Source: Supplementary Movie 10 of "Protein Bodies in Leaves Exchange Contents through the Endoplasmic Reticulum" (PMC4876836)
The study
The authors make Nicotiana benthamiana leaf cells form protein bodies (round protein stores) by transiently expressing fluorescent proteins fused to one of three tags, Zera, ELP or HFBI, and study how these bodies form, move and relate to one another.

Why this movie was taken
It follows Zera-GFP after photoconversion. Epidermal cells at 4 days post infiltration are filmed by confocal time-lapse. Green is unconverted GFP; a 405 nm laser can irreversibly switch GFP to a red-emitting form. Box 1 is the irradiated region (10% power, 700 ms; once, per the matching figure legend). Boxes 2 and 4 mark other protein bodies and box 3 cytoplasm. The left panel appears to be the green and red merge, the right panel red alone (inferred from the frames). The matching figure was imaged in Latrunculin-B, which depolymerizes actin, to hold bodies in focus; the movie caption does not mention it. Printed clock: 0 to about 22.5 min. Scale bar 10 µm.

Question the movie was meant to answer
After irradiation of box 1, what happens over time to the green and red signals inside and outside that box?

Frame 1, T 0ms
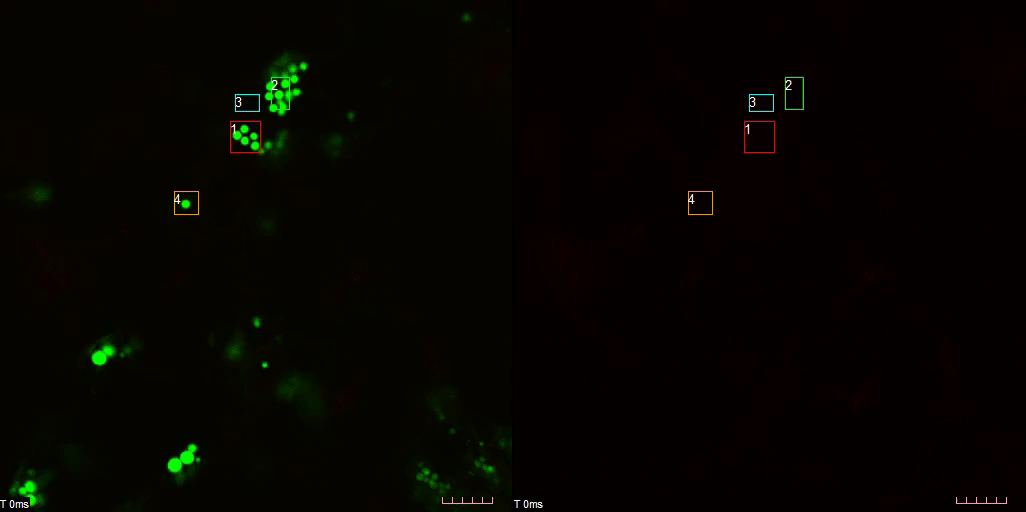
These leaf epidermal cells have packed a secretory-pathway protein into dense stores. Zera, the proline-rich N-terminal domain of maize gamma-zein, is known from other work to self-assemble inside the endoplasmic reticulum (ER), helped by disulfide bonds between its cysteines, and to swell the ER into membrane-bound protein bodies. At four days after infiltration the fusion has collected into round bodies, mostly one to two micrometres wide and a few nearer three, often clustered. Box 1 holds about five, box 2 samples a denser cluster and box 4 a single body. The cytoplasm in box 3 is nearly dark, so most detectable Zera-GFP sits in bodies, though a dilute pool in the ER could fall below detection. The blurred patches are probably bodies out of focus.

The experiment asks whether a body is a sealed deposit or trades its contents with others, perhaps through ER connections. Irreversible conversion of GFP in box 1 marks those molecules by origin: converted protein appearing in boxes 2 or 4 would suggest exchange, while unconverted protein returning to box 1 could be exchange or new synthesis.

For now the system is at baseline: every body carries unconverted GFP, and the converted form is absent from all boxes, with only a trace of background elsewhere, possibly autofluorescence.

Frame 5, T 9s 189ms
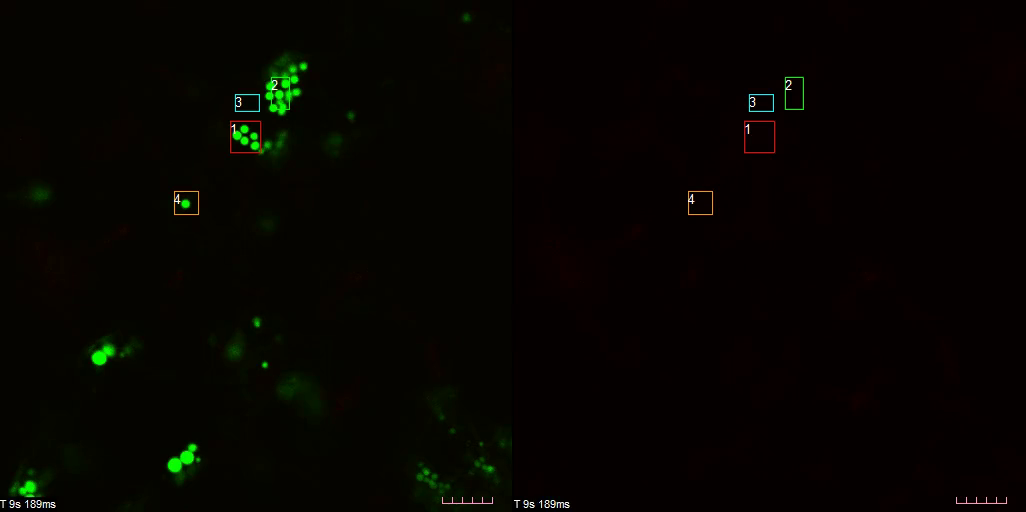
The protein bodies did not visibly change over these nine seconds: each keeps its place, size and unconverted Zera-GFP signal, and no converted form has appeared in any box, so the irradiation has evidently not yet marked box 1. Scanning alone therefore does not detectably convert or bleach the fusion on this timescale, which means a later change confined to box 1 can be credited to the 405 nm pulse.

The stillness is informative too. In untreated leaf epidermal cells, myosin motors on actin drive streaming that can carry ER-associated bodies micrometres within seconds, yet here even the lone body in box 4 stays put. That fits actin having been depolymerized by Latrunculin-B, as in the matching figure, although nine seconds could also catch naturally quiet bodies. Stationary bodies do not imply stationary contents: molecules could already be exchanging between them unseen, because all carry the same unconverted label.

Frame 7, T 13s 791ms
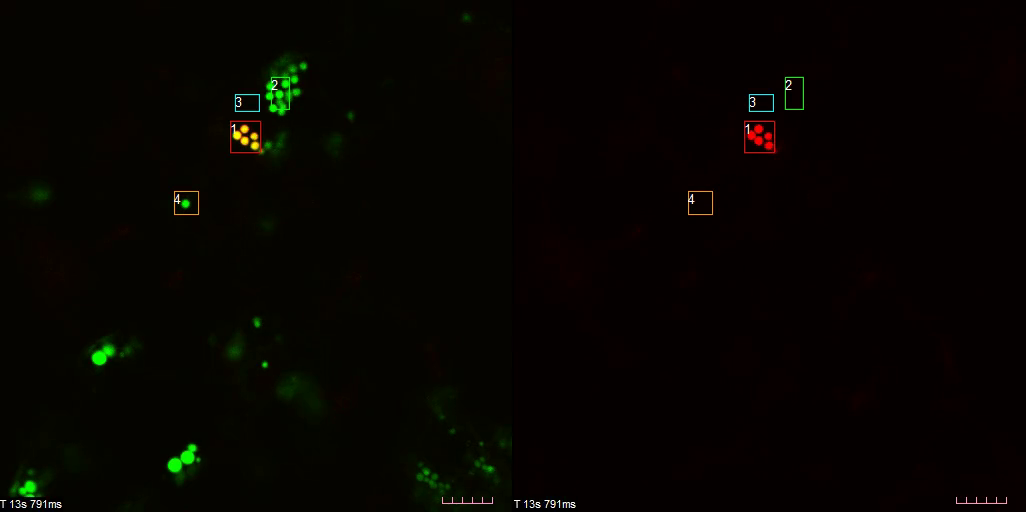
The five bodies in box 1 now carry a mark of origin: the 405 nm pulse has switched part of their Zera-GFP to the red-emitting form. The converted signal was already there by about 11.5 s, within one scan of the last unmarked image, too abrupt for synthesis or delivery and as expected for a light-driven change in the chromophore. Conversion is partial: the unconverted signal in these bodies drops by only about 15 to 25%. Part of even that drop is not conversion, because the unmarked body in box 4 dims by about 10 to 15% at the same scan, probably from a small focal jump.

Over the next 2.3 s the marked protein stays in these bodies, with none detectable in boxes 2, 3 or 4. That argues against a rapidly emptying, freely shared pool, but slow exchange or a highly diluted ER pool could escape detection. A faint converted signal at the lower corner of box 1 is probably a dim neighbouring body caught by the beam's edge, and a trace in the next faint body, about a micrometre outside the box, was probably made the same way, since it is there from the first scan. The bodies hold their shape and place, so the pulse did no visible damage.

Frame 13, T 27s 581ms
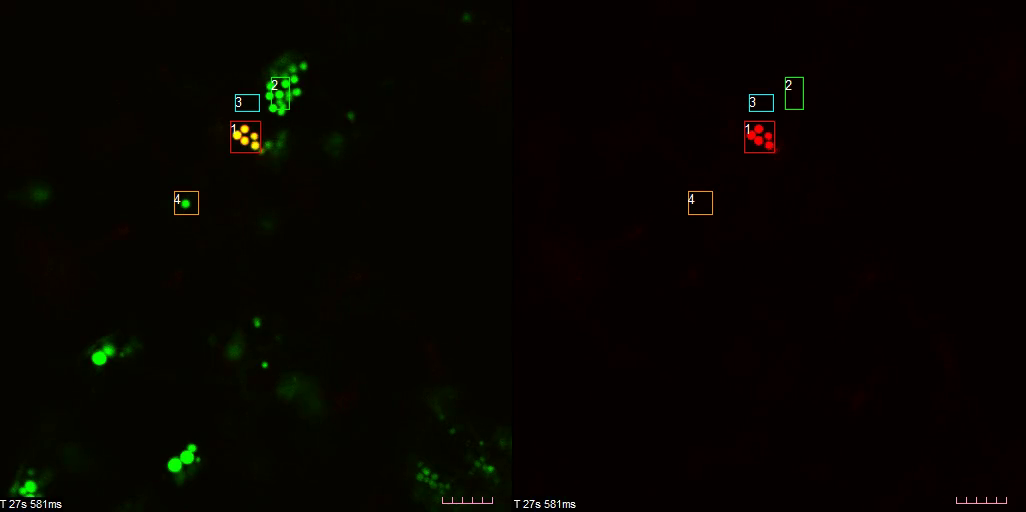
The protein bodies are holding on to their contents: about 16 s after the pulse was first evident, the five marked bodies show no loss of converted Zera-GFP. Their unconverted signal recovers slightly after its drop at the pulse, most in the upper body, but the unmarked body in box 4 brightens too and the converted form also edges up. A shared rise like that fits focus settling after the pulse better than refilling, although a small early refill of the upper body is not excluded. None of the converted form is detectable in boxes 2, 3 or 4, and the nearest faint body outside box 1 still shows only the trace it had from the first scan.

In other work, freely soluble GFP in the plant ER lumen spreads over micrometres within seconds, so a mobile pool in open continuity with these bodies should probably have begun to drain. Zera self-assembly could be holding the molecules in place, or narrow or absent ER connections could be confining them; this interval cannot separate the two. Exchange among the five marked bodies would be hard to see, since all carry converted protein, and bright signals near saturation could hide small losses. Slower exchange over minutes remains possible.

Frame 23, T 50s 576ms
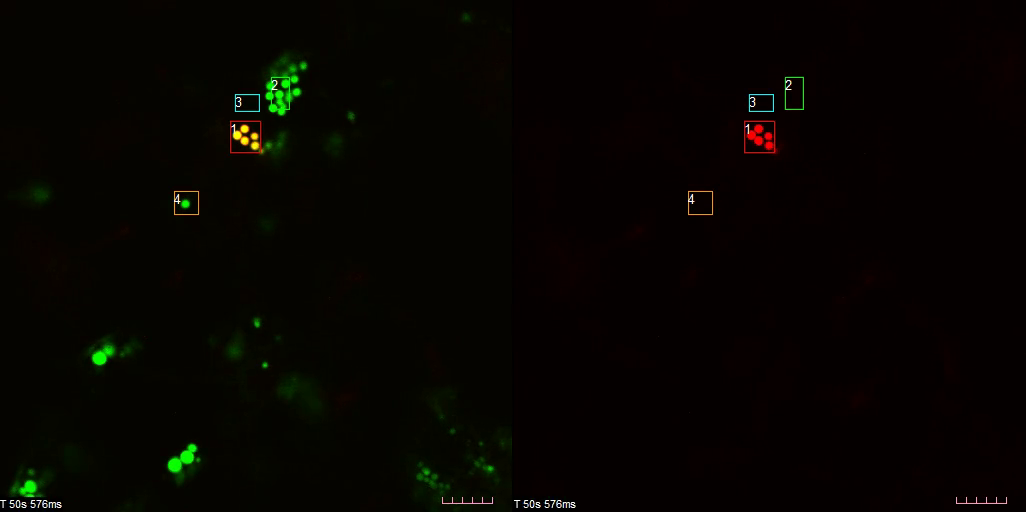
The protein bodies still show no clear exchange about 39 s after the converted signal appeared: the five marked bodies keep all of their converted Zera-GFP, and none is detectable in boxes 2, 3 or 4. Unconverted signal creeps up a little further in the three larger marked bodies, but box 4 does the same, so focus settling remains the likelier cause than entry of fresh protein. This extends the limit on exchange from seconds to most of a minute, making a freely diffusing pool in wide-open continuity with the ER less likely, although a slow trickle diluted into the ER could still be missed. The bodies in boxes 2 and 4 do not dim, so scanning has not noticeably bleached the unconverted form.

Every in-focus body, clustered or alone, has also held its position for some 50 s. A chance lull in streaming now looks less likely than it did at nine seconds, which strengthens the case that actin was depolymerized here too. If so, the stillness reflects lost transport, while the retained label reflects how tightly the bodies hold their contents.

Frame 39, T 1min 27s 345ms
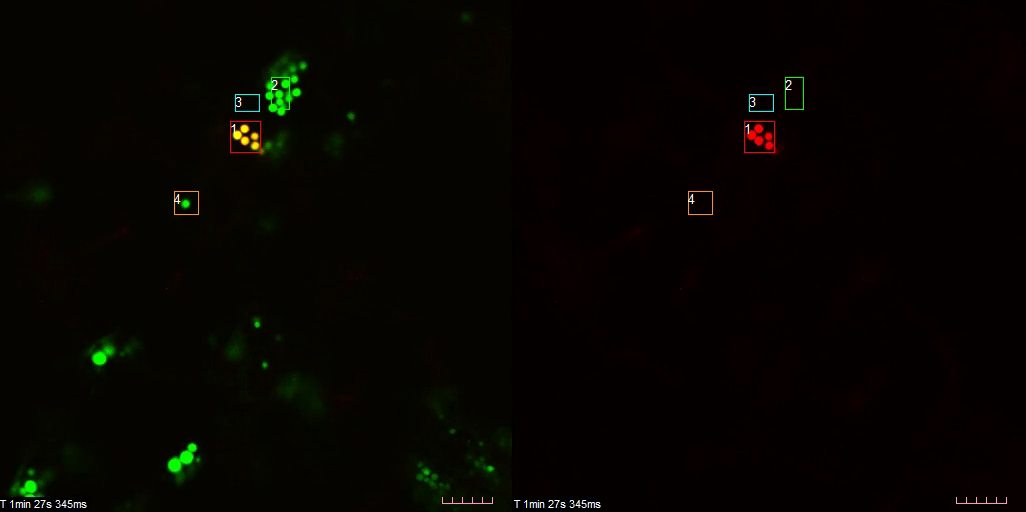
The protein bodies show no clear exchange of Zera-GFP over these 37 s. About 76 s after the mark first appeared, the converted form still sits in the five bodies and the dim spot at the corner of box 1, with none detectable in boxes 2, 3 or 4 and no return of the unconverted form. The dim spot is a useful check because it is well below saturation, so a large loss should show there even if the bright bodies hid one. It and the lowest small body are slightly weaker in both forms, which points to a small change of focus rather than leakage. The nearest faint body outside box 1 keeps only its weak early trace; a slight rise in that trace is too close to background to read as delivery.

This favours protein held within each body, probably by Zera self-assembly, over a pool that drains within a minute. One limit is that no marker outlines the cells, so boxes 2 and 4 may not share a cell with box 1. The nearest unmarked bodies are therefore probably the better test of local exchange.

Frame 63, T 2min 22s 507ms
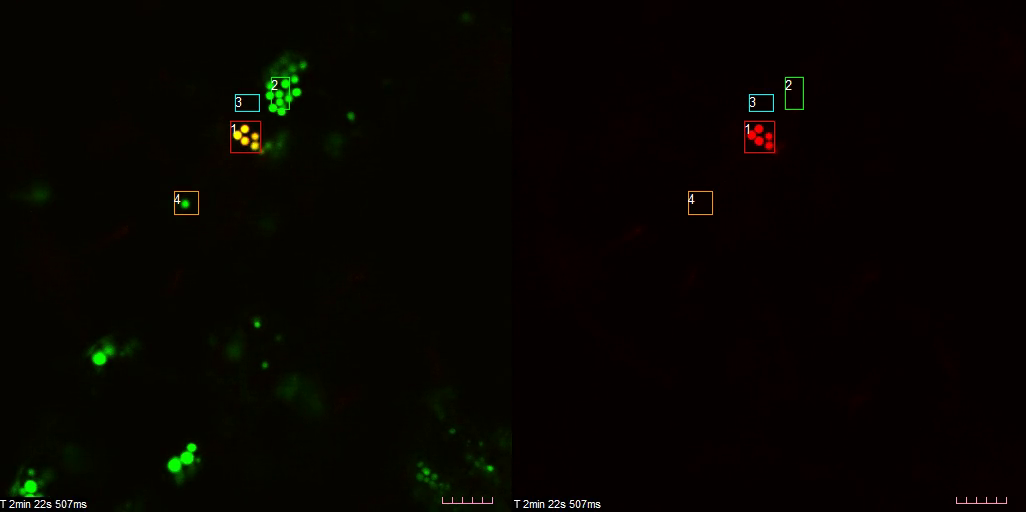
The protein bodies still keep their Zera-GFP to themselves about 131 s after the mark first appeared. The five bodies in box 1 hold both forms of the fusion with no clear shift in balance, and no converted form is detectable in boxes 2, 3 or 4; the nearest faint body outside box 1 shows no more than its weak early trace. Converted signal is a few per cent lower in most of the marked bodies, but unmarked bodies, including the one in box 4, are dimmer too, so focus is probably slipping. The dim marked spot at the corner persists, though it is too faint to rule out a modest loss.

The smaller marked bodies add a little to the case: with more surface for their volume, they should probably drain first if protein were leaking out, yet they remain clearly marked. This fits contents held by Zera self-assembly, but poor connection to the ER would look the same. The lack of visible unconverted return also gives no sign of rapid refilling by new synthesis, although a slow supply over two minutes would be too small to see against the unconverted protein already there.

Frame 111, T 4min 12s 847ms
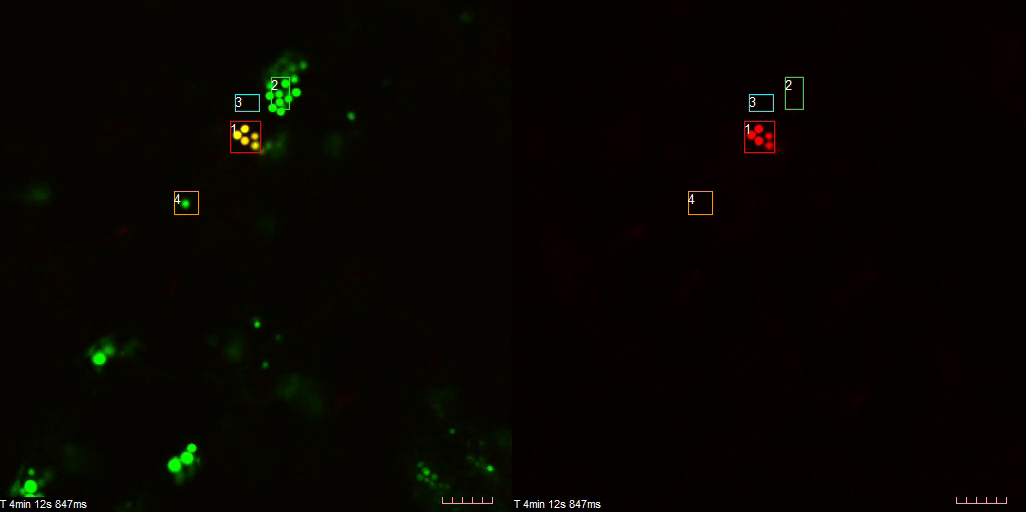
The protein bodies show no clear exchange of Zera-GFP over these 110 s, so large, fast exchange is now excluded for about four minutes after the mark first appeared. The five marked bodies still carry both forms of the fusion, while boxes 2, 3 and 4 show no detectable converted form and the faint body nearest box 1 gains no more than its early trace. The two smaller marked bodies are dimmer, by about a tenth in the converted form, but their unconverted signal has dropped too, as it has in unmarked bodies such as the one in box 4. A change shared by both groups and both forms points mainly to focus drift or mild bleaching rather than leakage. The larger bodies lose a few per cent of their converted signal without a matching unconverted loss, a difference still too small to interpret.

Molecules in these bodies therefore probably turn over slowly, if at all, on a scale of minutes, as expected for a self-assembled Zera store, although poor ER connection remains possible. All the bodies also keep their positions, so this tests exchange between separate, stationary bodies; it does not test whether contents would mix if moving bodies met, as they could with actin intact.

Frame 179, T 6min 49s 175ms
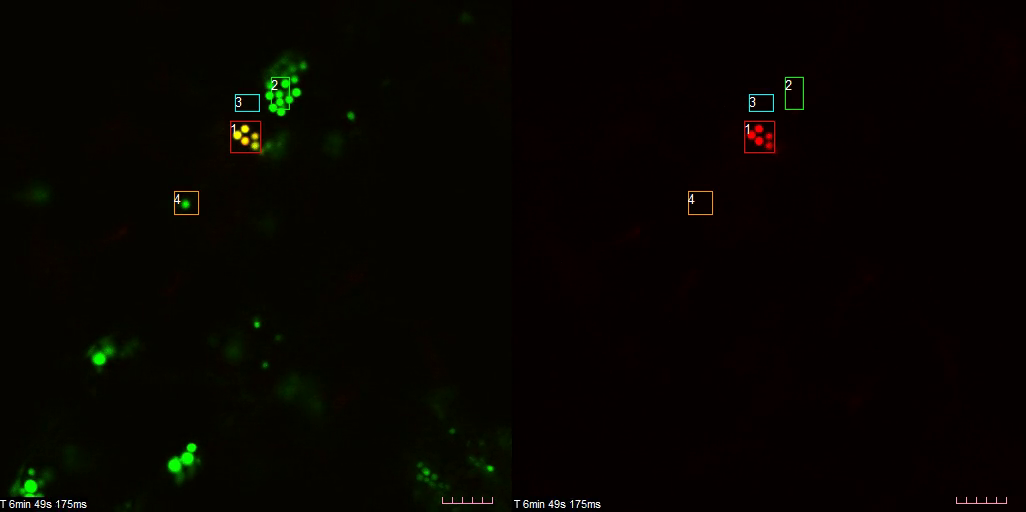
The marked bodies are beginning to lose converted share. Over these 156 s the lowest small body drops about 14% of its converted Zera-GFP, the other small body about 8% and the larger ones about 4 to 6%, while their unconverted signal hardly changes. The unmarked body in box 4 is also nearly steady, so focus drift explains this poorly. Counted from the first minute, the lowest small body has lost about a third of its converted signal and the central body about a tenth, although part of the small bodies' earlier fall was shared by the unconverted form.

Two processes could do this. The converted chromophore may bleach under repeated scanning, or marked molecules may be leaving slowly, probably through the ER, with unconverted ones replacing them. Small bodies have more surface for their volume and should show exchange first, but being less saturated they would also reveal bleaching first. Boxes 2, 3 and 4 show no converted form, so any protein that left is too dilute to see. Even the fastest body needs roughly ten minutes to lose half of its mark, probably too slow for soluble protein in a wide-open ER connection. The bodies also remain in place, as expected without actin-driven transport.

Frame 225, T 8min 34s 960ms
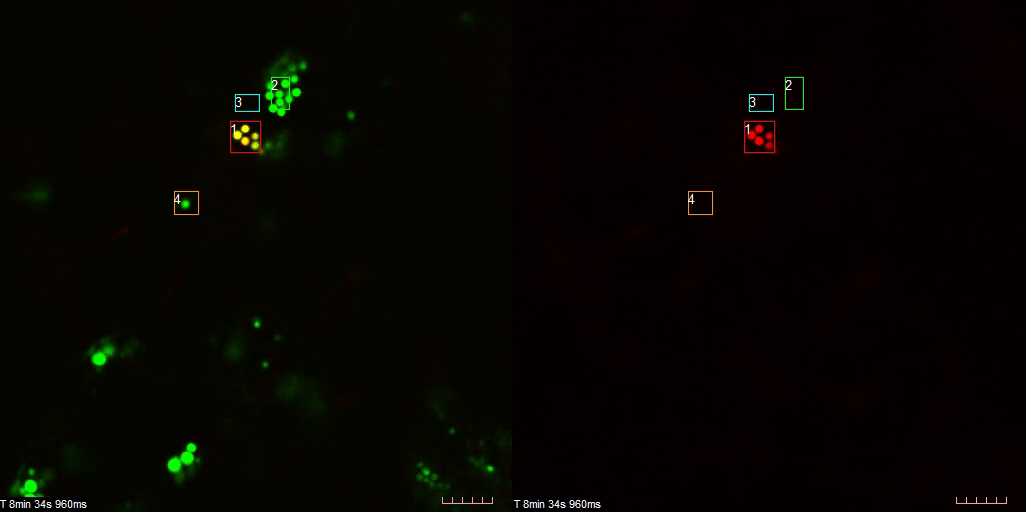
The converted share of the marked bodies keeps edging down, and a focal shift makes this easier to see. At about 8.2 minutes bodies brighten together in the unconverted form, marked and unmarked alike, including the one in box 4, so better focus is the likely cause rather than refilling. The converted form in box 1 does not brighten with it: it falls by a few per cent in four of the five bodies and holds in the central one. A focus change should have lifted both forms, so the loss of converted signal is real, whether by bleaching or by slow exchange. Boxes 2, 3 and 4 still show none. The faint, elongated converted-channel signal near box 4 was there before the pulse and matches no body, so it is probably autofluorescence rather than escaped protein.

The bodies also keep their individuality. Those that appear to touch, in the box 2 cluster and in the group of large bodies farther away, have stayed separate and round throughout. Liquid-like droplets in direct contact would often coalesce within minutes, so their persistence suggests that each has its own membrane, a cohesive Zera core, or both. Apparent contact could still hide a gap below the resolution limit.

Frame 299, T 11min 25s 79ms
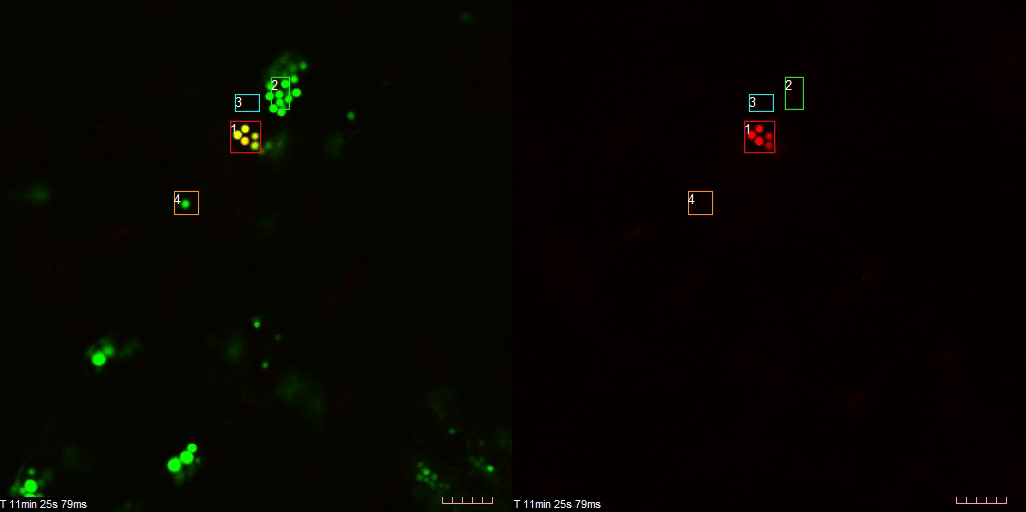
The marked bodies go on losing converted share. Over these 170 s the two small bodies and the upper larger one each lose about 6 to 8% of their converted Zera-GFP, and the left and central ones about 2 to 3%, while the unconverted signal holds or rises slightly. Box 4 is nearly unchanged, so the balance shifts without a matching change in focus. The upper body shows that the loss is not limited to small ones, though near-saturated signal in the large bodies could hide more.

A fall in the converted form alone leaves two explanations: the converted chromophore may be bleaching with repeated scanning, or marked molecules may be slowly leaving through the ER, with unconverted ones replacing them. Unequal loss between neighbours scanned alike fits simple bleaching less easily, but differences in saturation and depth could also produce it.

Boxes 2, 3 and 4 still show no converted form about 11.2 minutes after marking. That excludes large transfer, but not a slow leak diluted across the ER and many bodies.

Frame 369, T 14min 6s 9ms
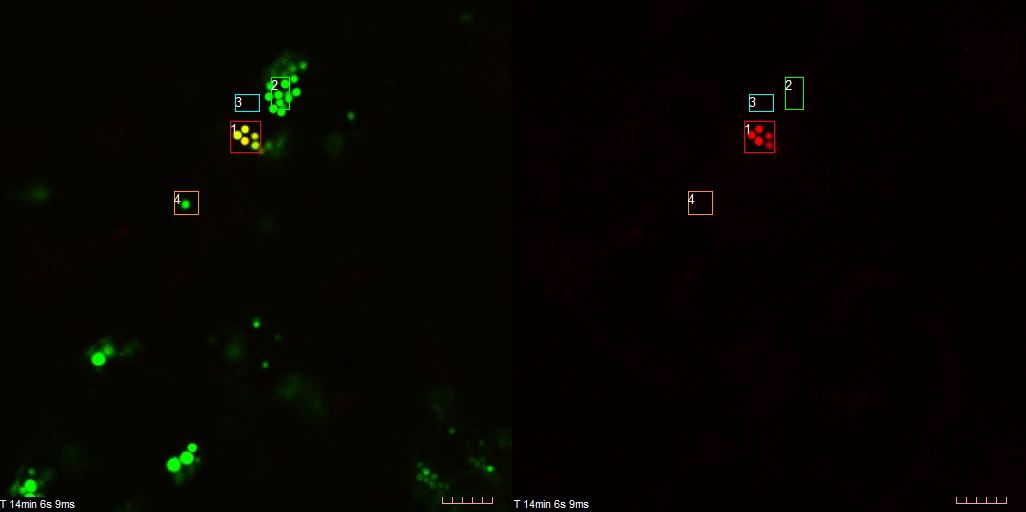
The slow fall in converted share continues, unevenly. By about 13.9 minutes after marking, the lowest small body and the upper and left larger ones have each lost about another 5 or 6% of their converted Zera-GFP, while the other small body and the central one hold theirs. Unconverted signal is steady or slightly up in all five, but box 4 brightens similarly, so it gives no separate evidence of refilling.

The central body is informative. It sits among the others and receives the same scanning, yet its converted signal has stopped falling, even at its unsaturated rim. Uniform bleaching would not predict that, whereas a body with poorer ER connection or a denser Zera core would exchange less. Its near-saturated signal makes this suggestive only.

Boxes 2, 3 and 4 show no converted form, and all bodies remain separate and nearly in place.

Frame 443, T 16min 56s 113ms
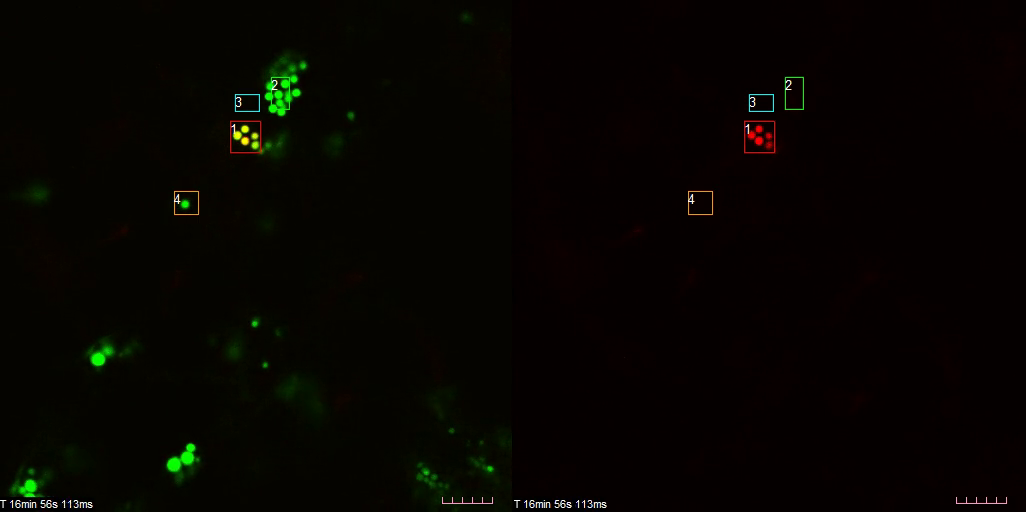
The marked bodies drift further toward the unconverted form over these 170 s. The two small bodies lose about another 8 or 9% of their converted Zera-GFP and the upper larger one about 7%, while the left and central bodies change by only about 2%. The loss in the small bodies is not a passing dip: it adds to a decline that has run for some twelve minutes, and their unconverted signal has meanwhile risen a little, as it has in unmarked bodies coming back toward focus.

Bleaching of the converted chromophore and slow replacement by unconverted protein both remain possible. Boxes 2, 3 and 4 still show no converted form about 16.7 minutes after marking, and the unmarked bodies hold their signal. Most bodies therefore keep more than half of their converted signal where it was made, although a slow leak diluted into the ER would go unseen.

